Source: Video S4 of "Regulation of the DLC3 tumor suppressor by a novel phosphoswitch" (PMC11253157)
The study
The authors use human MCF7 cells in culture to test how a stretch of basic amino acids in DLC3 (the polybasic region), and two serines within it, affect where the protein sits in the cell, and whether DLC3 has a role in cell division.

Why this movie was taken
It is one of a set comparing DLC3 variants in dividing cells. These cells stably carry a doxycycline-inducible GFP-DLC3, induced for 24 h. The variant has serines 208 and 215 changed to aspartate to mimic phosphorylation, plus K725E, which makes it GAP-inactive (the on-screen label gives only S208/215D). Left panel: GFP-DLC3 variant (green). Right panel: merge with SPY555-tubulin (red, microtubules; used by the authors to identify the midbody) and SPY650-DNA (blue, DNA). Live spinning-disk imaging. The printed clock (hh:mm) runs from 00:00 to 02:25 over 30 frames, so about 5 min per frame if evenly spaced. Scale bar 10 µm.

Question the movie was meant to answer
Where is this DLC3 variant found as a cell divides, and does its distribution change over time?

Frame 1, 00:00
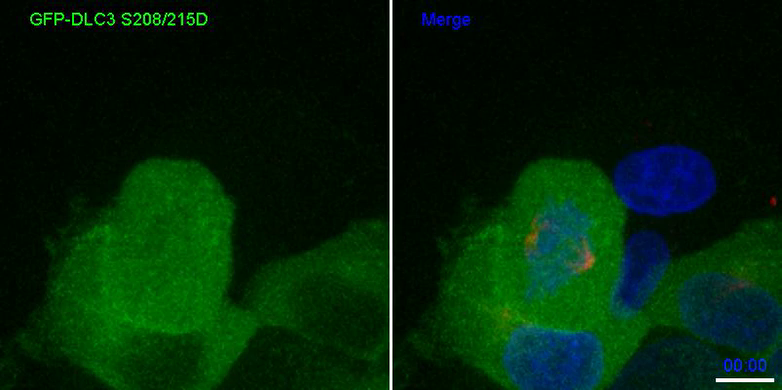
DLC3 is a RhoGAP: it switches off Rho-family GTPases such as RhoA, whose active form drives the actomyosin ring that cleaves a dividing cell. Such a protein acts only where it is anchored, and a polybasic stretch can hold a protein on the inner plasma membrane by pairing with negatively charged phospholipids. Aspartates at 208 and 215 add negative charge there, so this variant would be expected to bind membrane more weakly. K725E removes GAP activity, so the variant's location can be followed without the excess protein itself turning Rho off.

The central cell is in mitosis, probably late prometaphase. SPY555-tubulin marks two spindle poles on opposite sides of the chromosomes, which are condensed but still form a broad, ragged mass rather than a tight plate. GFP-DLC3 fills this cell's cytoplasm almost evenly, reaching into the chromosome region, with no enrichment on the spindle and no continuous cortical rim. Slightly brighter edges where it meets neighbours could be some contact-associated protein or simply overlapping cells. In expressing interphase neighbours, the nuclei are dimmer than the cytoplasm, so the variant is mostly cytosolic there. The test is whether it stays dispersed once a furrow and midbody form.

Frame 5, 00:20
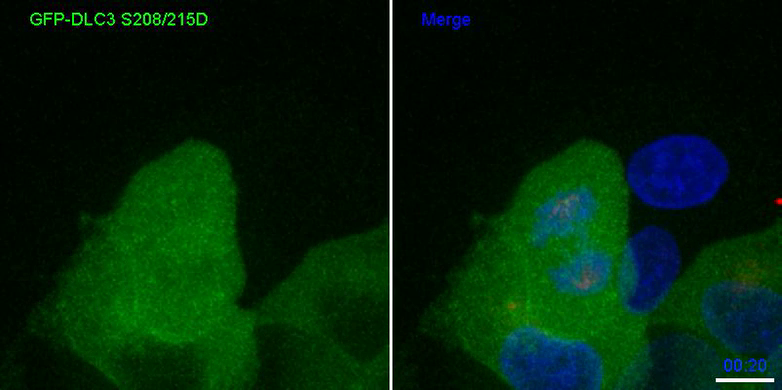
The cell has entered anaphase: between 00:15 and 00:20 its single chromosome mass split into two sets about 11 µm apart. This abrupt step probably reflects checkpoint release, when APC/C activates separase to cut cohesin and spindle forces pull the sisters apart. In the preceding 15 minutes the spindle turned, its tubulin-marked poles swinging from across the cell toward its long axis. In other cells, cortical dynein pulling on astral microtubules does this, and it probably helps here to give each daughter room. Faint DNA signal lingers between the two sets, possibly trailing chromosomes or a bridge, but one frame cannot settle this.

GFP-DLC3 S208/215D remains dispersed through the cytoplasm, with no gathering at the poles, between the separating chromosomes or along the equatorial cortex. No clear furrow has formed, so chromosome separation alone does not recruit this variant; the stages at which RhoA drives constriction are still to come.

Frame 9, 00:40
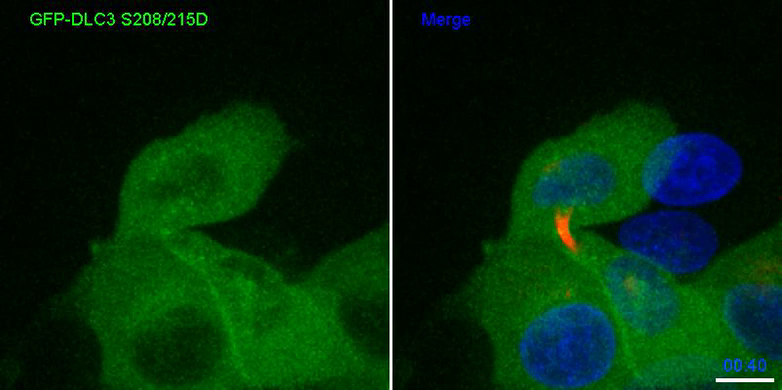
The cell has divided its cytoplasm and is leaving mitosis. The furrow had notched the free side by 00:25 and was deep by 00:30, presumably driven by RhoA-dependent actomyosin. Over the same minutes, the loose midzone microtubules were squeezed into a dense tubulin bundle, now about 8 µm long, linking the daughters as an early intercellular bridge. The DNA masses have become smooth and oval, suggesting that nuclear envelopes are re-forming. GFP-DLC3 exclusion is only beginning: the upper nucleus carries about three-quarters of the surrounding cytoplasmic signal and the lower one almost as much as its cytoplasm, against about half in expressing interphase neighbours. The DNA trailing between the sets is no longer visible, which argues against a persistent chromatin bridge.

GFP-DLC3 S208/215D remains mostly cytosolic. Bright spots appeared in the dividing cell at 00:25 and were mostly gone five minutes later. Interphase neighbours did not become speckled in that frame, so a simple focus change is unlikely and short-lived vesicles are a reasonable guess. Thin lines along neighbour contacts suggest a small junctional pool, though overlapping edges could contribute. A few brighter specks lie near the bridge, but the variant does not concentrate along the microtubule bundle.

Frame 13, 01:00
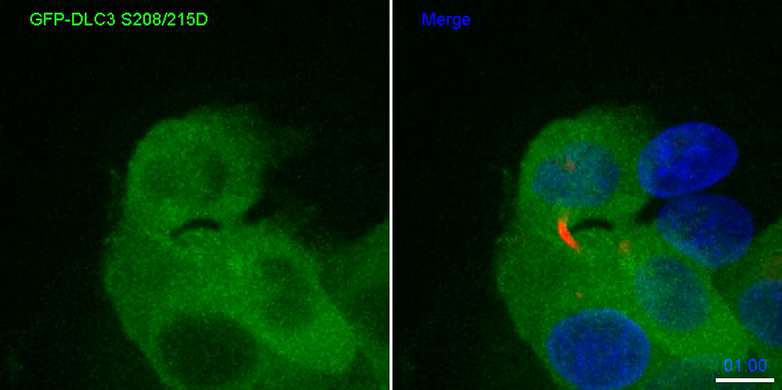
The daughters are settling into interphase but remain joined. The tubulin bundle of the bridge has narrowed by roughly a sixth since 00:40 (about 1.7 to 1.4 µm) and shortened to about 6 µm, with no visible break, so microtubule compaction is continuing and abscission has not happened. The daughters are spreading back against each other: by 00:50 their margins met beyond the bridge, and the open cleft became a closed slit. New adhesion probably drives this, though overlap could look similar. Their nuclei have enlarged modestly, as expected while chromatin decondenses. The lower daughter's tubulin focus, probably its centrosome, now lies beside its nucleus on the bridge-facing side.

GFP-DLC3 S208/215D remains mainly cytosolic and does not mark the bridge; its signal dips to about half the cytoplasmic level along the bundle, and the earlier specks there did not build up. A faint brighter patch near the lower centrosome may be vesicles or thicker cytoplasm. The line between the lower daughter and its neighbour faded after 00:50 as these cells reshaped, weakening the case for a stable junctional pool and favouring contact geometry or overlap.

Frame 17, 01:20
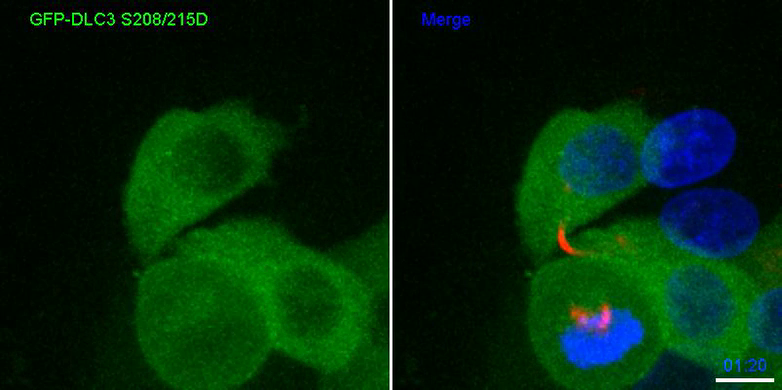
A neighbour touching the lower daughter has entered mitosis. Its single tubulin focus was two by 01:10, consistent with separating centrosomes, while its DNA brightened and condensed. Between 01:10 and 01:15 its nuclear envelope apparently broke down: the smooth nuclear outline became ragged and GFP-DLC3 S208/215D lost its nuclear exclusion. By 01:20 tubulin-rich asters reach the chromosomes as a prometaphase spindle forms. The cell has rounded, probably through rising cortical tension, yet the variant shows no clear enrichment at its cortex or on its spindle. This second cell supports the idea that the even mitotic distribution reflects cytosolic protein mixing through the former nuclear space.

The daughters remain joined by a continuous tubulin bundle of similar length, now more bent, perhaps by cell movement and the neighbour's rounding. The variant still does not mark it. The slit between the daughters reopened from 01:05, so the earlier apparent closure was overlap or transient contact, not lasting adhesion.

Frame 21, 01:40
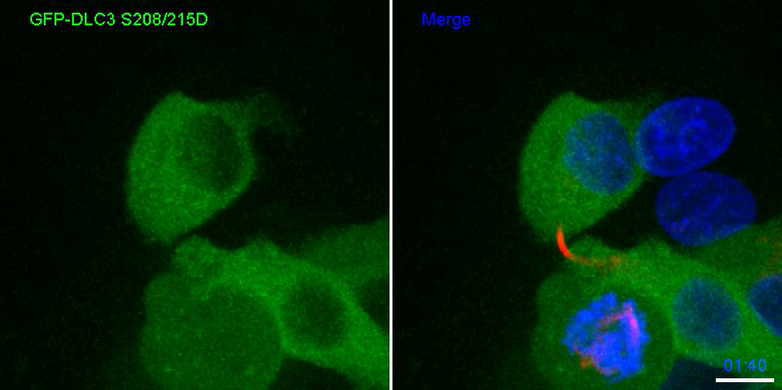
The neighbour is building a bipolar spindle. At 01:20 its two tubulin-marked poles lay about 5 µm apart on one side of the chromosomes; by 01:30 they were about 13 µm apart and flanked the DNA. In other cells, kinesin-5 slides antiparallel microtubules to push the poles apart, and it probably does so here. The chromosomes opened into a ring at 01:25, as microtubules gained access to the centre. At 01:40 they still form a broad, ragged mass, with the poles overlying them, perhaps because the spindle has tilted, so this is prometaphase, with no tight plate. GFP-DLC3 S208/215D stays diffuse throughout, without enrichment at the poles or cortex.

The daughters have drawn back from each other along the slit, and the lower one has pushed out a small lobe beside the bridge. The tubulin bundle nevertheless remains continuous, with a fainter tail running toward the lower centrosome, so there is no sign of abscission about 70 minutes after deep furrowing. The variant still does not accumulate there.

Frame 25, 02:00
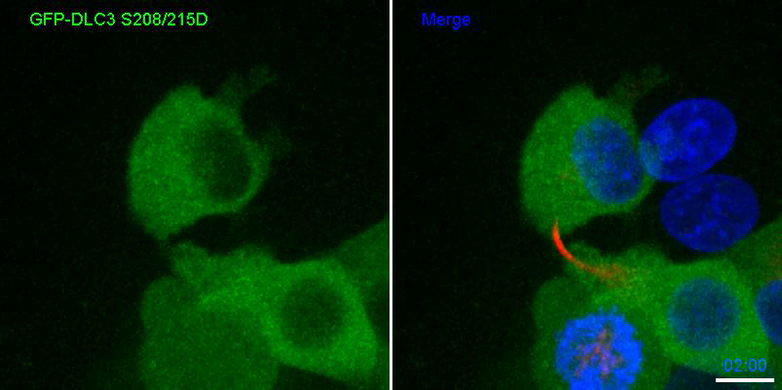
The daughters' facing margins are drawing apart while the cells stay joined: the cleft near the bridge widens from about 2 to 4 µm, although their nuclei do not move further apart, so this is margin retraction more than whole-cell separation. The brightest part of the tubulin bundle lengthens only slightly, from about 5.5 to 6.5 µm at half its peak brightness, and is less sharply bent. Some tension is possible, but the bridge still curves, and in HeLa cells straight bridges are the ones taken to be tensed (PMC9730121). The larger change is in the tail, which brightens and fans out near the lower daughter's centrosome, so bridge microtubules may run deep into that cell. With no break 90 minutes after deep furrowing, abscission is still pending. The upper daughter meanwhile extends thin protrusions on the side away from the bridge, next to the non-expressing cells, and partly withdraws them.

The neighbour's chromosomes have gathered into a compact rosette around a central tubulin focus by 01:50, replacing the two flanking poles. This supports the suggested tilt: the spindle is probably now viewed nearly end-on, though alignment cannot be judged from this angle. No anaphase is visible.

GFP-DLC3 S208/215D remains cytosolic and enriched on neither bridge nor spindle. Its brighter signal around the lower nucleus probably reflects thicker cytoplasm as that daughter's outline rounds.

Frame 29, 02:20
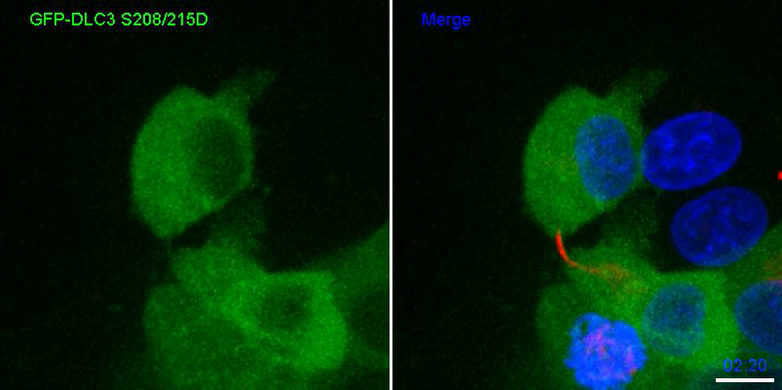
The lower daughter has stopped drawing away and spreads back toward its sister. The cleft stayed open through 02:15, but by 02:20 a thin, faintly GFP-filled sheet reaches across much of it, probably an actin-driven lamella. Its opposite margin pulls in while its nucleus shifts toward the bridge and becomes indented, as if the cell were repolarising. The bridge persists and matures: its bright tubulin segment has thinned from about 1.0 to 0.7 µm and shortened to about 5 µm, which fits continued loss of microtubules. Its fainter tail remains continuous, with no visible abscission 110 minutes after deep furrowing.

The neighbour changes abruptly about 65 minutes after envelope breakdown. Its chromosome arms splayed outward at 02:15; by 02:20 the open rosette has collapsed into a narrower, denser, smoother-edged mass, and the central tubulin star has given way to several foci around its rim. Anaphase seen nearly end-on would look like this, with the two sets stacked, and is a plausible reading; two sets are not resolved, so spindle tilting or a rearranged metaphase remains possible.

GFP-DLC3 S208/215D stays diffuse and absent from bridge and spindle; the new sheet's weak signal fits thin cytoplasm.

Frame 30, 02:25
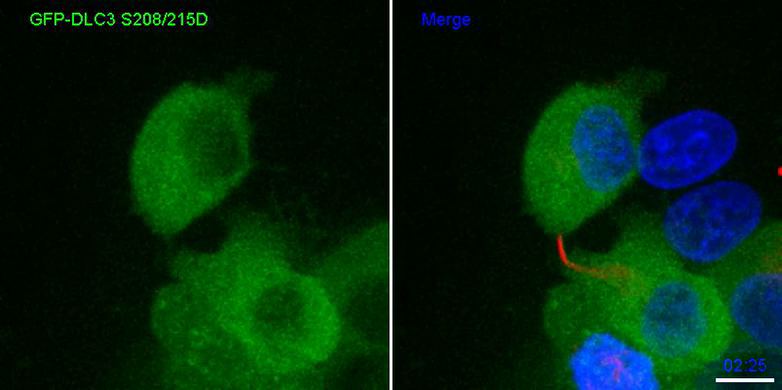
The daughters end the movie still joined by tubulin: the bridge's bundle and its tail into the lower daughter remain unbroken about 115 minutes after deep furrowing. The upper daughter has no matching tail, so a microtubule cut at that end would be hard to see. Normal adherent human fibroblasts take 2–3 hours to complete this process (PMC5823655), so this need not mean a delay. The lower daughter keeps shifting toward its sister. Cytoplasm fills the base of its new sheet while the faint leading part near the sister fades, leaving an open pocket beside the bridge. Its far margin draws in and its nucleus regains a smooth oval, so the indentation was temporary.

The neighbour's chromosomes stay packed in a smooth, dense mass and shift partly out of view. The mass has not reopened into a rosette, which suits the possible end-on anaphase, but separated sets are still not visible.

GFP specks now appear across the neighbour, five minutes after its chromosomes collapsed. The first cell showed similar spots at 00:25, five minutes after its chromosomes were seen apart, so they may be brief vesicles that form at mitotic exit. Otherwise GFP-DLC3 S208/215D stays cytosolic, from spindle to late bridge. That fits weakened membrane binding, though bright cytosol could mask a small membrane pool, and showing the aspartates are responsible requires the other variants.

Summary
Cell division separates chromosomes on a microtubule spindle, then cuts the cytoplasm with a RhoA-driven ring, leaving a microtubule-filled bridge for later abscission. DLC3 can switch Rho off, but it must be positioned at membranes to act locally. Its polybasic region could provide an anchor, which phosphate-like charges should weaken.

The central cell was in late prometaphase at 00:00, separated its chromosomes between 00:15 and 00:20, and furrowed deeply by 00:30. By 00:40 its tubulin had packed into a bridge, and the smooth daughter nuclei were beginning to exclude GFP-DLC3, reaching near-interphase exclusion by about 01:20. The bridge narrowed from about 1.7 µm at 00:40 to 0.7 µm at 02:20, bent, and kept a bright segment of roughly 5–7 µm. Its tubulin remained unbroken at 02:25, while the daughters' margins drew apart and the lower one spread back.

A neighbour lost its nuclear exclusion between 01:10 and 01:15, rounded and built a spindle. Its chromosome rosette abruptly collapsed into a dense, smooth mass between 02:15 and 02:20, possibly anaphase seen end-on. The variant stayed mainly cytosolic in both cells.

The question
GFP-DLC3 S208/215D is mainly cytosolic throughout division. It fills the cytoplasm and chromosome region at 00:00, shows no equatorial enrichment at 00:20, and does not mark the tubulin-labelled bridge at 00:40, 01:20, 02:00 or 02:25. In the companion movie of GFP-DLC3 K725E, a bright GFP spot does sit on the compacting midzone and early bridge, so such a signal would have been seen. The main change is nuclear: the variant mixes through the former nuclear space in mitosis and is gradually excluded again from 00:40 to about 01:20. Specks near the early bridge did not accumulate. The neighbour-contact line was weak, about 15–20% above adjacent cytoplasm, and faded after 00:50; in the companion K725E and S208/215A movies, contact lines are much stronger.

The movie answers where the bulk protein lies clearly, but the full question partly. It cannot exclude a small membrane pool beneath bright cytosol, shows no clear abscission, and follows one complete cytokinesis. The companion movies of the polybasic-region deletion (no midbody signal) and of S208/215A (strong contact signal) point to charge in this region as the cause, but each shows one representative cell.

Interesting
GFP spots appear at 00:25, five minutes after the first cell's chromosomes were seen apart, and mostly vanish by 00:30; they appear again in the neighbour at 02:25, five minutes after its chromosomes collapsed. Interphase cells did not become speckled at the same moments, and K725E shows similar spots around furrowing. They could be brief recruitment to vesicles at mitotic exit. Confidence is moderate that the spots are real, low for what they are. Faster volumetric imaging with endosome and membrane markers, beside GFP alone, would test this.

The neighbour's collapse at 02:20, about 65 minutes after envelope breakdown, could be end-on anaphase, a late alignment step or spindle tilting. Confidence is moderate for a real rearrangement and low to moderate for anaphase, because two sets are not resolved and the cell partly leaves view. Three-dimensional imaging with a kinetochore or securin marker would decide.

The bridge's faint tubulin tail brightens toward the lower daughter's centrosome as the cleft widens. Daughter movement may load the bridge, and in HeLa cells high bridge tension delays abscission (PMC9730121), but this bridge stays curved, which argues against strong tension. The geometry is clear; tension and centrosome attachment are guesses. Laser-cutting the bridge, marking centrosomes and tracking ESCRT-III under altered traction would test both.

